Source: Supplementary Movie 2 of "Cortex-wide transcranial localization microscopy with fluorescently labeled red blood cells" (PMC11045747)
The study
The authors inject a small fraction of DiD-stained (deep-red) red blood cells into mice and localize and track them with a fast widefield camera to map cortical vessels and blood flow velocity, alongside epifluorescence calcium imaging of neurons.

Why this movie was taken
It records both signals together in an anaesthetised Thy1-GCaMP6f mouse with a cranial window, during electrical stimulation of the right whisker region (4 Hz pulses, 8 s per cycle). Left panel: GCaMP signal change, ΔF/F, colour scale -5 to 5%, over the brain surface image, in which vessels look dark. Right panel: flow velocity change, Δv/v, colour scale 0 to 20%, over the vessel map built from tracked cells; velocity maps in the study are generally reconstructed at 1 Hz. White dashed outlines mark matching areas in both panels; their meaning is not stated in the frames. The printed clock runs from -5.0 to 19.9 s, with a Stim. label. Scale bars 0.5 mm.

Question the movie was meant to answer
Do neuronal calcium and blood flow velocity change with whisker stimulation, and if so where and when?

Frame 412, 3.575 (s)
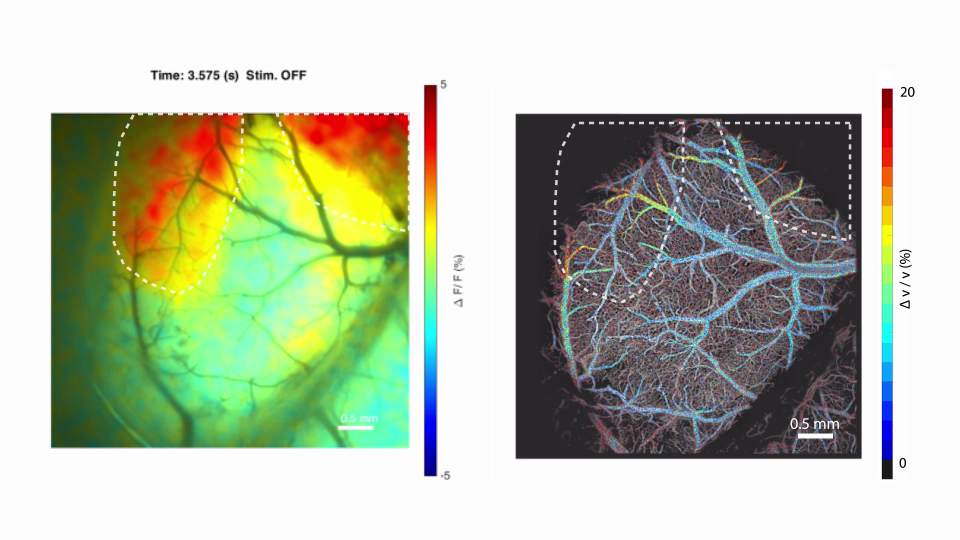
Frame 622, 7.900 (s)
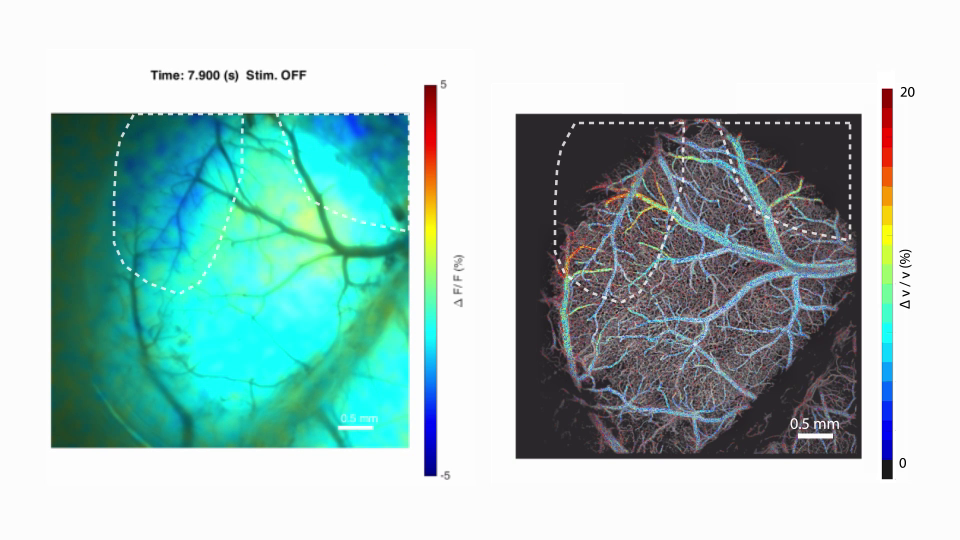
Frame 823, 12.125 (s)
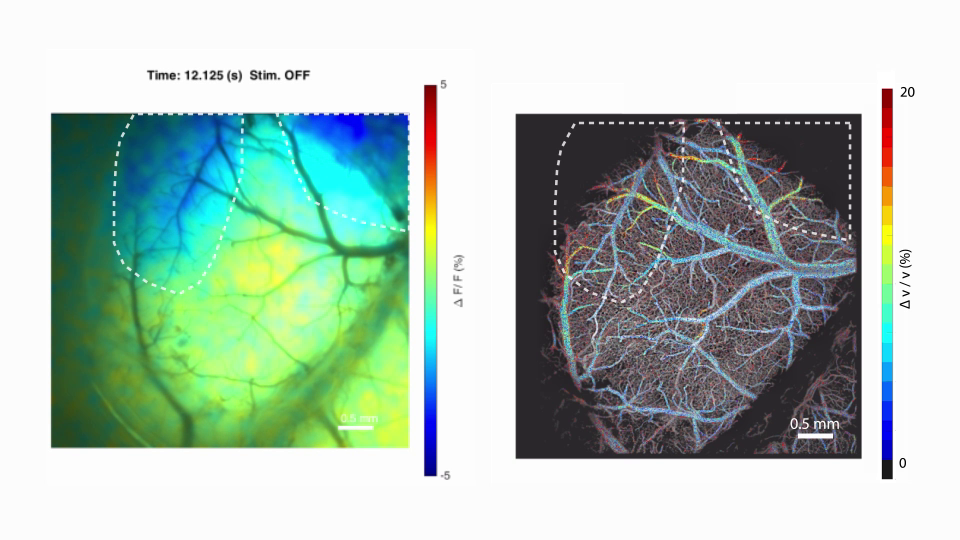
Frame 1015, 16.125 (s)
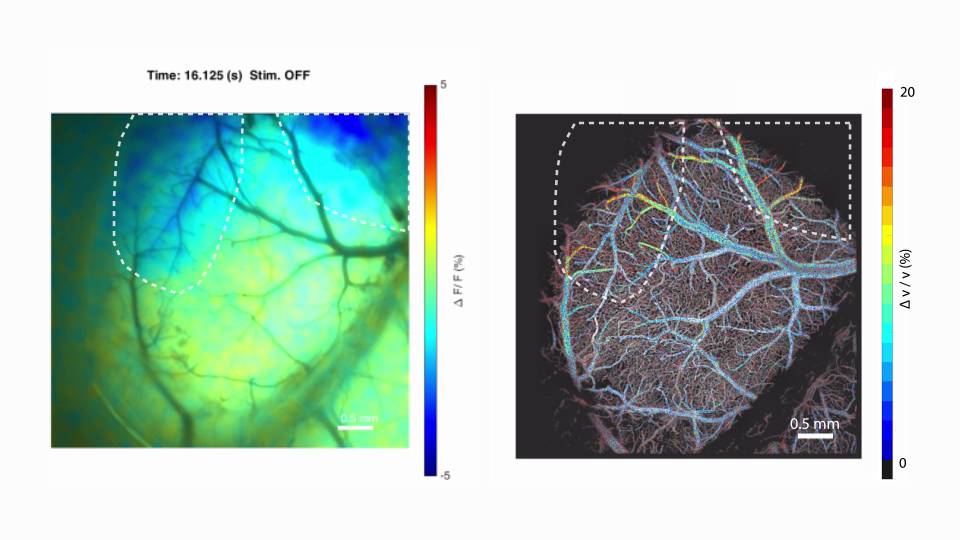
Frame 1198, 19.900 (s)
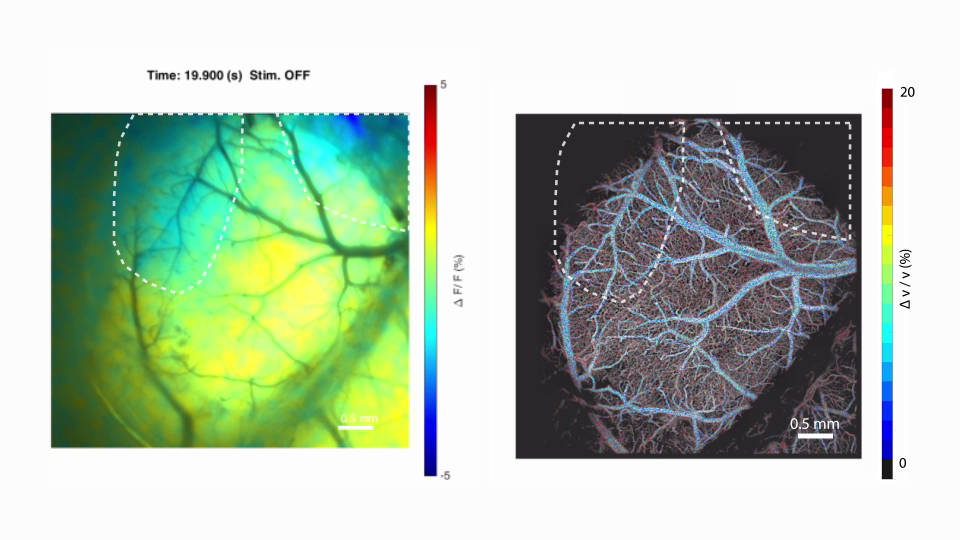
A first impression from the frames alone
The vessel tree in the whisker-responsive area carries its own slow negative signal, opposite in sign to the neurons beside it, and this outlasts the fast flow. Frames: at 7.075 s the tissue of the larger area is above baseline during a burst while the vessel tree within it is below baseline. At 5.650 and 7.825 s the tree is again lower than nearby tissue. The pattern is not obvious at 2.825 s, so it builds over seconds, and it is still visible at 19.2-19.9 s, when branch velocity has returned to its pre-stimulus level. Opposite signs in adjacent pixels cannot be one uniform calcium change. Knowledge: haemoglobin absorbs GCaMP excitation and emission light, so a widening or fuller vessel darkens. Inference: the vessel pixels may act as a built-in reporter of local blood volume, suggesting that volume stays raised after velocity recovers. That would partly explain the long post-stimulus dip.

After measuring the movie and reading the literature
Widening brain artery likely shadows the calcium signal
In one mouse, a branching surface artery turns darker than its surroundings in the uncorrected calcium map during whisker stimulation and stays so for the 12 seconds recorded afterwards, most likely because extra blood in a widened artery absorbs the light, a well-known optical effect that this movie cannot prove.

The deciding tests cannot be run on this movie: its underlay is a static picture, so vessel width is not measurable, and there is no reflectance channel. What follows is a measured pattern plus an inferred cause, in one mouse and one arterial tree.

Blood absorbs both the blue light that excites GCaMP and the green light it emits, so a widening surface artery darkens an uncorrected calcium map. I turned display colour back into ΔF/F. Before stimulation the artery trunk and its flanks match (difference 0.00, slope 1.00). The trunk then falls below its flanks, halfway by 1.8 s, by 0.81% at 7.3 s, and by 0.58% on average from 8 to 20 s. Ten of ten points along the tree are negative in every window after onset. Tissue is patchy: random lines average zero, but their 5th percentile is -0.45 at 6-8 s, so weak single segments prove little.

Vessel controls support an arterial source. The lower trunk and its two branches give -0.77, -0.53 and -0.32. Another branch from the same upper trunk gives -0.37; I infer it is arterial from its flow direction. An artery outside the active area gives 0.00. Named veins give -0.12 to +0.16. Against this, the upper trunk gives only -0.18, no stronger than two veins at -0.17.

Parts of the original wording fail. Artery and mean flank clearly oppose in sign in 1 of 600 frames, and pulses pass through artery pixels with gain 0.98-1.10: a slow offset, not an inverted response. 'Outlasts the fast flow' compares a dark artery with coloured vessels that are mainly veins, fast until about 17 s and fading only at 18-20 s.

The authors label this tree arterial (Supplementary Fig. 6g). Their correlation map shows it low or negative in velocity response (Fig. 3j), whereas Supplementary Fig. 6h plots a modest rise; I leave that conflict open. Fig. 3k plots the slow decline and undershoot in a tissue box beside the artery without comment, and the Methods mention no haemoglobin correction. In the other movie, from another mouse, arterial diameter recovers by about 10-14 s, which counts against dilation held to 20 s.

The mechanism is established. PMC5003860 describes arteriolar dilation with little venous dilation, and uncorrected GCaMP whisker responses dominated by negative haemodynamic contrast; PMC12119086 shows dilation lowering GFP fluorescence without calcium.

Conclusion: shadow by an artery, likely (85%) but inferred; volume outlasting flow, not established (15%). Known contamination, useful as a caution about this paper's calcium undershoot.

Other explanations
1. Display bias from dark pixels: under 3%; pre-stimulus difference 0.00, slope 1.00, and dark veins lack it. 2. Focus or motion: about 5%; would act on high-contrast veins too and give two-sided edges; the profile is a single dip. A local movement of the artery only is not excluded. 3. Diluted neuronal signal over the vessel: about 3% alone; cannot make the artery more negative both when flanks are positive and when they are negative. 4. Calcium fall in tissue around the artery, or patchy neuronal activity that happens to follow the tree: about 5%; not excluded without reflectance, and the wide random-line spread shows the tissue is patchy. 5. Oxygenation change without volume: expected strongest in veins, opposite to what is seen; may contribute. 6. The broad tissue dip after stimulus: neuronal undershoot, blood volume, or both; cannot tell.

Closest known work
Nearest: PMC5003860 (opened, keyword passages), review of wide-field optical mapping. Same: arterioles widen with more total haemoglobin while veins dilate little; dark vessels in ratio images are dilations; an uncorrected GCaMP whisker response dominated by negative haemodynamic contrast; raw against corrected GCaMP in an anaesthetised Thy1-GCaMP3 mouse, 8 s hindpaw stimulation. Differs: uses reflectance, no red-cell velocity map. Left as new: only this one example beside a velocity map. PMC12119086 (opened, keyword passages): GFP fluorescence falls as vessels dilate; cites Shen 2012 on cells under arterioles. PMC8270975 (opened, keyword passages): whisker stimulation dilates pial arterioles in anaesthetised Thy1-GCaMP6 mice; the passages read do not treat a fluorescence shadow. PMC5759369 (not opened, abstract opening only): corrects green fluorescence for haemoglobin.

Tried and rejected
Artery velocity from hue: unstable in this pale-blue trunk; raw R-B shows no clear change, Fig. 3j shows low or negative correlation, but Supplementary Fig. 6h plots a modest rise, so the sources conflict and no claim of unchanged artery speed is made. Vessel width: not measurable, as the underlay is static. Vein2-far values suffer from clipping (pre slope 0.69). A claim that all veins lack the signal was dropped: they average small negatives to -0.17, with vein1 inside the area positive. First right-panel update computation ran out of memory, redone in a check.

